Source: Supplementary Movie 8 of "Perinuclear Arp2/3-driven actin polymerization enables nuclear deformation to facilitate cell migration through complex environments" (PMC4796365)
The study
The authors film mouse bone-marrow-derived dendritic cells moving in microfabricated PDMS channels with narrow constrictions, and ask how these cells and their nuclei deal with tight spaces.

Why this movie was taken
To see where a cell in such a channel is close to the bottom wall. One immature dendritic cell from an invariant chain knock-out mouse ("IiKO") is shown; no drug is mentioned. After a title card, three stacked strips show the same field: bright field (top), reflection interference contrast microscopy, RICM (middle), and RICM merged with Hoechst in red, marking nuclear DNA (bottom). RICM contrast depends on the gap between cell membrane and substrate; close contact usually looks darker. The narrow segment mid-channel is the constriction: 15 µm long, 2 µm wide, 3.5 µm high. The clock is in hh:min:sec and ends at 00:12:10; the frame interval is not stated. Scale bar 15 µm. The channel coating is not stated for this movie.

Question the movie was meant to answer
Which parts of the cell are in close contact with the channel bottom, and how does this change over time relative to the nucleus and the constriction?

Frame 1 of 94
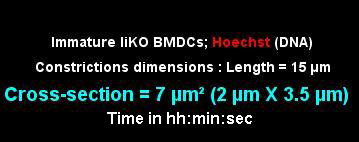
The system is an immature dendritic cell crawling through a channel that pinches to a 2 by 3.5 µm gap, 15 µm long. Immature dendritic cells patrol tissues and sample antigen, squeezing through small pores as they go. From other work, actin polymerisation drives their front and myosin II contracts the cell body and rear. Under confinement they can push against the walls with little integrin adhesion. The cytoplasm deforms easily, but the nucleus, stiffened by chromatin and lamins, usually limits passage; a 7 µm² opening should force it to deform strongly. This cell lacks invariant chain, the MHC class II chaperone, which in wild-type immature cells also draws myosin II toward the front and intermittently slows migration. Knock-out cells are known to move faster and more steadily, probably making passages easier to catch.

RICM will report where the ventral membrane lies close to the channel floor, and Hoechst where the DNA is. Together they test whether contact belongs to the leading edge, the nuclear region or the rear, and whether it changes as the nucleus enters the constriction. Contact alone will not reveal adhesion or force. This opening frame is only a title card, so the cell's starting position, shape and contacts are still unknown.

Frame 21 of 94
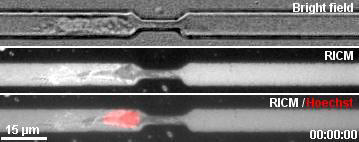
The dendritic cell has its nucleus at the mouth of the constriction, with most of its cytoplasm behind, so the nucleus sits toward the front, probably about to be tested by the gap. Hoechst marks a nucleus about 12 µm long and 6 µm wide, nearly filling the channel, blunt at the constriction and tapering rearward. It must narrow about threefold to enter. Mottled RICM signal inside the gap suggests that a thin, DNA-free protrusion already reaches through much of it, as expected if cytoplasm deforms more easily than the nucleus.

RICM is darkest under the front half of the nucleus, suggesting that the ventral membrane is pressed close to the floor there. The granular rear gives brighter, patchy signal, consistent with looser contact. The nucleus may be pushing the membrane down, or the cell may be adhering beneath it; one image cannot separate these. The clock reads zero, so direction and speed are not yet known.

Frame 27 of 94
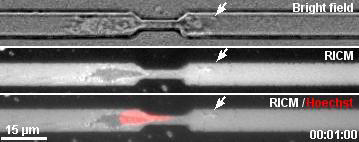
The dendritic cell is now forcing its nucleus into the gap without visibly stalling. Hoechst shows a rounded nuclear front at the mouth for about 20 s, then a narrow cone that reaches well into the constriction by one minute. The nuclear tip advances roughly 10 µm while its rear advances about half that, so the nucleus stretches from about 12 to 18 µm, with a wide rear part still waiting outside. Its leading cytoplasm emerges beyond the exit from about 0:30, and the cell's rear is drawing forward. Front pulling, rear contraction and perinuclear actin could all drive this; in other work, immature dendritic cells passed constrictions without contractility but needed Arp2/3-nucleated actin (PMC6474329).

Close contact first runs ahead of the nucleus. A DNA-free RICM-dark plug, about 6 µm long, fills the far half of the gap at 0:10–0:30 and is lost by 0:40, as cytoplasm spreads past the exit. Behind it, the front-half contact under the nucleus was brief: darkening becomes a midline spindle beneath the wide nuclear portion and extending behind it, while the nuclear tip and the emerged front show little. The plug may be the leading protrusion filling the gap, and contact without DNA overhead weakens simple nuclear pressing on the floor as the cause.

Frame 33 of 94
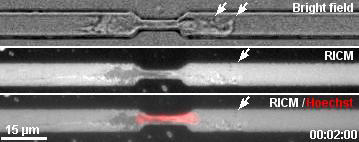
The dendritic cell is threading its nucleus through the gap without arrest. The nuclear front reaches the exit by about 1:30–1:40 and re-expands there, while the rear remains a small bulb at the entrance. The nucleus is now a dumbbell about 20 µm long; its tip advanced roughly 8 µm and its rear 6 µm in a minute. DNA probably widens again as wall compression is released, and chromatin flow through the neck could help. The leading cytoplasm held nearly still from 1:10 to 1:40, then surged as the nucleus emerged. A large vesicle there, probably a macropinosome, comes and goes.

Close contact has followed the nucleus into the constriction: the RICM-dark zone extends under its neck, trailing the nuclear tip by several micrometres, while the front remains bright and patchy. This qualifies my last note, since squeezed DNA does overlie contact. The membrane could be pressed down by the filled gap or held by cortical tension; strong adhesion at the front finds no support here.

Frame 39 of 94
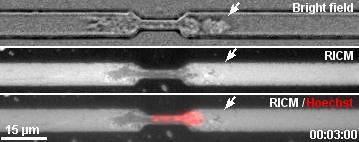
The dendritic cell is drawing in the back of its nucleus while its leading edge first gains, then gives up ground. The nuclear rear moves about 5 µm into the gap, mostly by 2:30, whereas the tip advances about 3 µm and then slips back 1–2 µm. The nucleus shortens from about 20 to 17 µm and its freed front rounds up, probably from elastic recoil and chromatin moving through the neck.

The front extends about 4 µm by 2:20, pauses, and after 2:40 retracts about 6 µm into a granular clump. Protrusion probably weakened while cortical contraction continued; the nuclear tip's slip suggests that both were pulled back together.

Close contact spreads forward under the squeezed nucleus, filling the gap to its exit by 2:50. By 3:00 about three-quarters of the nuclear footprint lies over RICM-dark floor, up from less than half. Front RICM texture nearly vanishes while the front is extended, so it was probably lifted or poorly attached, and dark patches appear beneath the freed nuclear bulb only during retraction. The dark zone behind the nucleus stays put as DNA leaves it, showing that close contact there does not need the nucleus overhead.

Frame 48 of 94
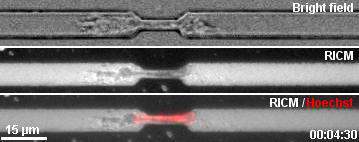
The dendritic cell reverses, taking its nucleus back toward the entrance. After a brief forward rebound of about 1 µm, the nucleus retreats from 3:30: its entrance-side end moves back roughly 7 µm and its exit-side end 4–5 µm, so it re-stretches from 17 to 20 µm as the freed bulb narrows and re-enters the gap. The former front shrinks to a tapered remnant while the former rear extends a few micrometres, suggesting that polarity is flipping. Because the entrance-side end leads, traction from that side probably contributes, though squeezing the bulb back into the neck would also lengthen the nucleus.

Close contact at the old front is fleeting: a DNA-free dark patch at 3:10–3:30 fades to a spot, then a thin streak, and is gone by 4:20, as if membrane settled and then peeled away. Inside the gap contact persists as the nucleus slides back over it, and is lost only near the entrance by 4:20–4:30. The dark zone at the old rear breaks up as that side extends, leaving a patch beside the returning nucleus. Extending ends again look loosely attached, whereas the squeezed middle stays close to the floor.

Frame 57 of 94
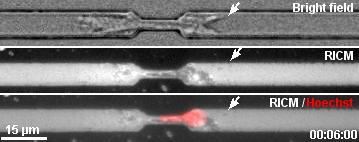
The dendritic cell stops reversing and drives its nucleus forward again, so the retreat was one swing of an oscillation. The nucleus barely moves until 5:00; by 6:00 its rear has advanced about 9 µm into the gap and its tip about 5 µm, shortening it from 20 to 16 µm as the freed bulb refills. The leading edge gains 2–3 µm by 5:10, gives it back by 5:40, and is forked and extending again at 6:00. The old rear narrows to a cone while its far end stays put. The nucleus keeps moving while the front retracts, so front protrusion alone does not explain it. Pushing from behind is possible, but in other work immature cells passed constrictions without contractility and needed Arp2/3-nucleated actin (PMC6474329), so actin around the nucleus is as good a candidate.

Close contact switches sides on the open floor but persists in the gap. Dark patches behind the nucleus largely fade by 5:30, while a DNA-free patch appears ahead of it by 5:20; beneath the squeezed nuclear neck the floor stays RICM-dark until about 5:50. The front patch stays nearly fixed as the nuclear tip comes up to it and overlaps only its rear part, so the nucleus did not create it by pressing from above. It could be a temporary foothold, but RICM cannot show whether it bears force.

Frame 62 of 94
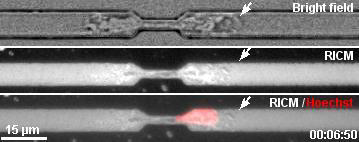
The dendritic cell is now close to freeing its nucleus, with a renewed front and an advancing rear. The nuclear rear moves steadily about 5 µm but at 6:50 is still 2–3 µm inside the gap, while the tip lags until 6:10 and then gains about 3 µm. The nucleus shortens from about 16 to 14 µm as DNA empties from the neck into the widening bulb, so release from compression probably helps it out.

Bright RICM texture spreads ahead of the nucleus from 6:10, before granular cytoplasm visibly fills the front by 6:40–6:50; a thin protrusion probably leads and cytoplasm flows in behind. The trailing edge draws in by about 2 µm, mostly after 6:20, so protrusion and rear contraction could both contribute.

Close contact is lost almost everywhere. The dark patch ahead of and under the bulb breaks up from 6:20 and is nearly gone by 6:50, although the nucleus fills the space above it, and the long-lasting contact inside the gap lifts as well while DNA still occupies the neck. Close contact is therefore not fixed by nuclear position, and the former "foothold" is not needed for continued advance.

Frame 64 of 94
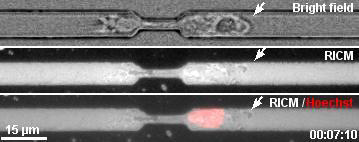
The dendritic cell has freed its nucleus from the constriction and is now hauling its remaining cytoplasm after it. The nuclear rear clears the exit by about 7:00 and advances nearly 4 µm overall, while the tip gains about 2 µm by 7:00 and then holds. The nucleus shortens from 14 to 12 µm and blunts at the back, regaining roughly its starting length, so most of its stretch was reversible.

The trailing edge draws in about 4 µm over both steps, whereas the leading edge waits until after 7:00 and then jumps about 3 µm. Retraction therefore starts before this protrusion, so rear contraction could push cytoplasm forward, though actin growth could also extend the front. A large vesicle ahead of the nucleus, about 7–8 µm across, stays in place as the front passes it; it stands out mainly because the bright-field focus changes at 7:00. It may be a macropinosome, although those of invariant chain knock-out cells are reported to be smaller than wild-type, and rather static (PMC4491822).

RICM under the free nucleus stays bright. Small dark patches appear in DNA-free cytoplasm near the new front, and a dark streak lies in the tail at the entrance, so close contact again lies away from the nucleus.

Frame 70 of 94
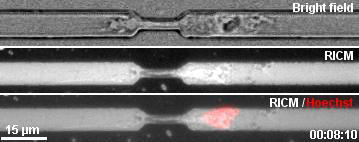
The dendritic cell is carrying its freed nucleus away from the constriction behind a new one-sided protrusion, while its tail lags. The leading edge holds until about 7:30, then extends 7–8 µm, mainly along one side wall. The nucleus advances about 5 µm without net lengthening, and its front skews toward that same wall. The trailing edge draws in by at most 2 µm, mostly by 7:40, so the cell elongates. Front-directed pulling or internal flow therefore fits the later advance better than the rear-first retraction I favoured last time. The vesicle shrinks as the nucleus reaches and overlaps it, and could also be displacing the nucleus sideways.

Close contact toward the front again comes and goes, mostly without DNA overhead: dark patches ahead of the nucleus enlarge from 7:20 to 7:50, fade by 8:00 and leave only small spots by 8:10 as the front extends, while about a fifth of the nuclear footprint darkens only briefly, at 7:50. The tail behaves differently. From 7:30 its DNA-free cytoplasm keeps steady close contact within the entrance half of the gap, so filling the gap brings membrane to the floor even without the nucleus. The front patches could be transient adhesions or simply membrane settling under its own fluctuations.

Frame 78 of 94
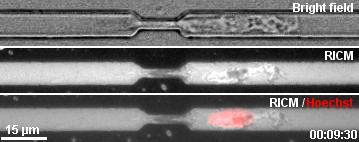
The dendritic cell is bringing the last of its body through the gap while its freed nucleus stretches again in the wide channel. The nuclear tip advances about 5 µm by 9:00 but the rear only 1–2 µm, taking the nucleus from about 12 to 16 µm before it eases to 15. Its projected area also rises by about a fifth, so flattening probably contributes alongside forward pulling or flow against a held rear. The leading edge barely moves until 8:50, then gains about 6 µm; the tail meanwhile withdraws in steps, nearly reaching the entrance by 9:30. The large vesicle stops standing out by 8:20 as the nuclear front evens out, weakly supporting sideways displacement.

Close contact persists beneath the DNA-free tail in the gap and shifts from the entrance half toward the exit as the tail is drawn in. It also forms under the free nucleus: a RICM-dark zone appears by 8:40, breaks up by 9:00, then returns at 9:10 under about a third of the nuclear footprint before shrinking to a patch under the front half at 9:20–9:30. Subnuclear contact therefore does not require squeezing, but it is transient; cortical pressing or adhesion could cause it.

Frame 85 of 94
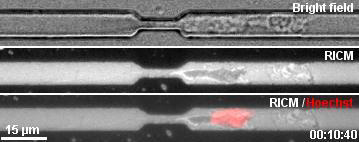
The dendritic cell is pulling its last tail out of the gap, and its body is briefly split between a moving front and a held-back nucleus. From 9:50 a granular front lobe stands apart from the nuclear region across a thinner bridge. That front gains about 4 µm by 10:20, while the nuclear tip recoils 2–3 µm and the rear hardly moves, so the nucleus shortens from 15 to 13 µm by 10:00. This relaxation comes while the tail is still in the neck, so tail tension alone cannot explain the earlier stretch; loss of forward pull across the thinning bridge fits better. The tail's contact stays in the neck until 10:30, then its dark end withdraws 6–7 µm to the exit in 10 s, leaving only a thin strand inside, and the nucleus begins to regain ground. Release of a held tail or rear contraction could explain that recovery.

Close contact moves from front to rear. A DNA-free RICM-dark patch at the front, strongest at 9:50–10:00, fades by 10:30. Meanwhile, separate dark areas under the nucleus and in the tail join into a midline spindle, much like the one during nuclear entry. The tail slides forward despite this contact, so the contact there is not firm anchorage; contraction pressing the membrane down is plausible.

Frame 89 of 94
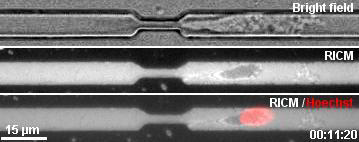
The dendritic cell is closing up its split body by driving nucleus and rear cytoplasm toward a front that waits. The nuclear rear moves steadily about 9–10 µm by 11:20 and the tip about 7 µm, so the nucleus shortens from roughly 13 to 11 µm, and its ragged outline becomes a smooth oval by 11:10. The thin bridge fills by 11:00, whereas the leading edge stays put until 11:10 and then jumps about 4 µm. The last thin strand of tail slips out of the neck by about 11:00. Release of rear tension and actomyosin contraction behind the nucleus probably drive this, with elastic recoil rounding the nucleus.

Close contact travels forward as well: the RICM-dark spindle broadens until it underlies about four-fifths of the nuclear footprint at 11:00, then shrinks to a compact patch under its rear and middle, plus DNA-free cytoplasm just behind. The nuclear tip and leading front stay largely undarkened. Fringes appear behind the patch while a tapered tail still reaches toward the exit, suggesting that the tail membrane is lifting off the floor. Forward movement of contact therefore need not mean that the tail itself is sliding forward.

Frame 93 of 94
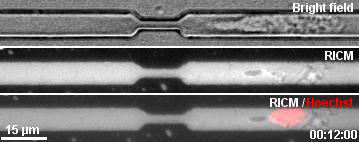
The dendritic cell is now moving as one unit down the wide channel and speeding up as its tail lets go. The nucleus advances about 10 µm in 40 s, its centre stepping from roughly 2 to 3 µm per 10 s, with little lasting change in length. The tail holds near the constriction exit until 11:30, then withdraws about 7 µm; the leading edge gains only about 1 µm by 11:40, then about 5 µm by 12:00. Tail release thus starts before most of the front's advance, which suggests that rear contraction carries nucleus and cytoplasm forward, although front pulling could contribute as protrusion and nuclear speed rise together.

Close contact does not travel with the nucleus this time. The RICM-dark patch keeps its front border nearly fixed on the floor while its back border moves forward, shrinking it from about 13 to 5 µm, and by 12:00 the nucleus has left it entirely behind. Contact is probably peeling off from the rear, either a dissolving adhesion or membrane lifting as the body thins. Acceleration as it shrinks argues against this patch providing essential traction, and could reflect reduced drag. Only small dark spots appear ahead of the nucleus.

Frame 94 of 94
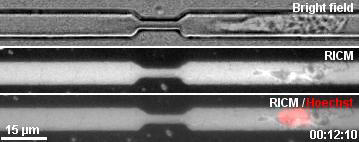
The dendritic cell keeps moving away from the constriction while swapping one area of close contact for others. The nuclear rear advances about 3 µm but its tip only about 1 µm, so the nucleus shortens by roughly 2 µm. The tail draws in about 2 µm and the leading edge gains about 1 µm, which again fits contraction from behind, though recoil of the nucleus could contribute.

The old RICM-dark patch behind the nucleus shrinks from the back to a remnant about 3 µm long, its front border almost fixed. A separate patch, 5–6 µm long, appears under the nuclear rear, and DNA-free patches enlarge just ahead of the nucleus. Contact thus advances by dissolving and re-forming, rather than by sliding with the cell.

Across this movie, close contact occurs beneath the nucleus, in the body behind it and sometimes at the front, inside and outside the constriction. Neither DNA overhead nor squeezing is required, and whether these contacts bear force remains unknown.

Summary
Confined dendritic cells combine front actin protrusion with myosin-driven body contraction; the nucleus is the part hardest to deform. In other work, immature cells passed constrictions without contractility but needed Arp2/3-nucleated actin (PMC6474329). Here the nucleus starts at the mouth of the gap (0:00), cones into it by 1:00 and becomes a dumbbell about 20 µm long, with its tip at the exit by about 1:40. After 2:40 the front retracts, and from 3:30 the nucleus backs up several micrometres. It drives forward again after 5:00, clears the exit by about 7:00 and recovers about its starting length, so its stretch is largely reversible. The nucleus re-stretches in the wide channel (about 8:10–9:00) while the tail lags, then shortens by 10:00. The tail's contact leaves the neck by 10:40, the nucleus rounds up, and the cell moves on, accelerating around 11:30–12:00. Front and rear advance at different times, so pushing, pulling and perinuclear actin all remain possible. Close contact lasts minutes in the gap and under the rear body, but often only tens of seconds at the front.

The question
The movie answers this partly. RICM-dark, probably close, contact lies mostly under the cell body and wherever the cell fills the gap. In the gap it appears first under DNA-free cytoplasm ahead of the nucleus (0:10–0:30), then under the squeezed nucleus (about 1:40–5:50), lifts by 6:50, and returns under the DNA-free tail (7:30–10:30). On the open floor it persists behind the departing nucleus at 3:00 (frame 39), appears ahead of it from 5:20 (by frame 57), and is largely lost under the emerging nucleus by 6:50 (frame 62). After passage it returns as a spindle under nucleus and tail (frame 85), then as changing patches (frame 94). It is not tied to DNA. Extending fronts on the open floor usually show little darkening, with brief exceptions. This is one knock-out cell, and RICM shows proximity, not adhesion, force or wall contact.

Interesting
1. The nucleus retreats after its front has already emerged, then resumes (3:30–6:00). Polarity may oscillate between the cell's two ends. I am sure of the reversal but not its cause. Imaging LifeAct and myosin II together, with Arp2/3 or myosin inhibition, would test this.

2. Some contact patches stay nearly fixed on the floor while the nucleus passes over them, then shrink from the back (clearest at 11:20–12:10). They could be short-lived adhesions or membrane lifting as the body thins. Cells in anti-adhesive PLL-PEG channels of the same study (Supplementary Movie 5) also thread their nuclei through such gaps, so strong adhesion is probably not essential. Paxillin or talin imaging, integrin blocking and traction measurements would separate these.

3. The free nucleus lengthens from about 12 to 16 µm while the tail is still in the neck, but shortens to 13 µm by 10:00, about 40 s before the tail lets go. Tail tension alone therefore does not explain the stretch; forward pull lost as the bridge to the front thins, or flattening (its projected area rises by about a fifth), fits better. Confidence is moderate. Laser-cutting the bridge or the tail, 3D nuclear imaging or disrupting nucleus–cytoskeleton (LINC) links would test this.

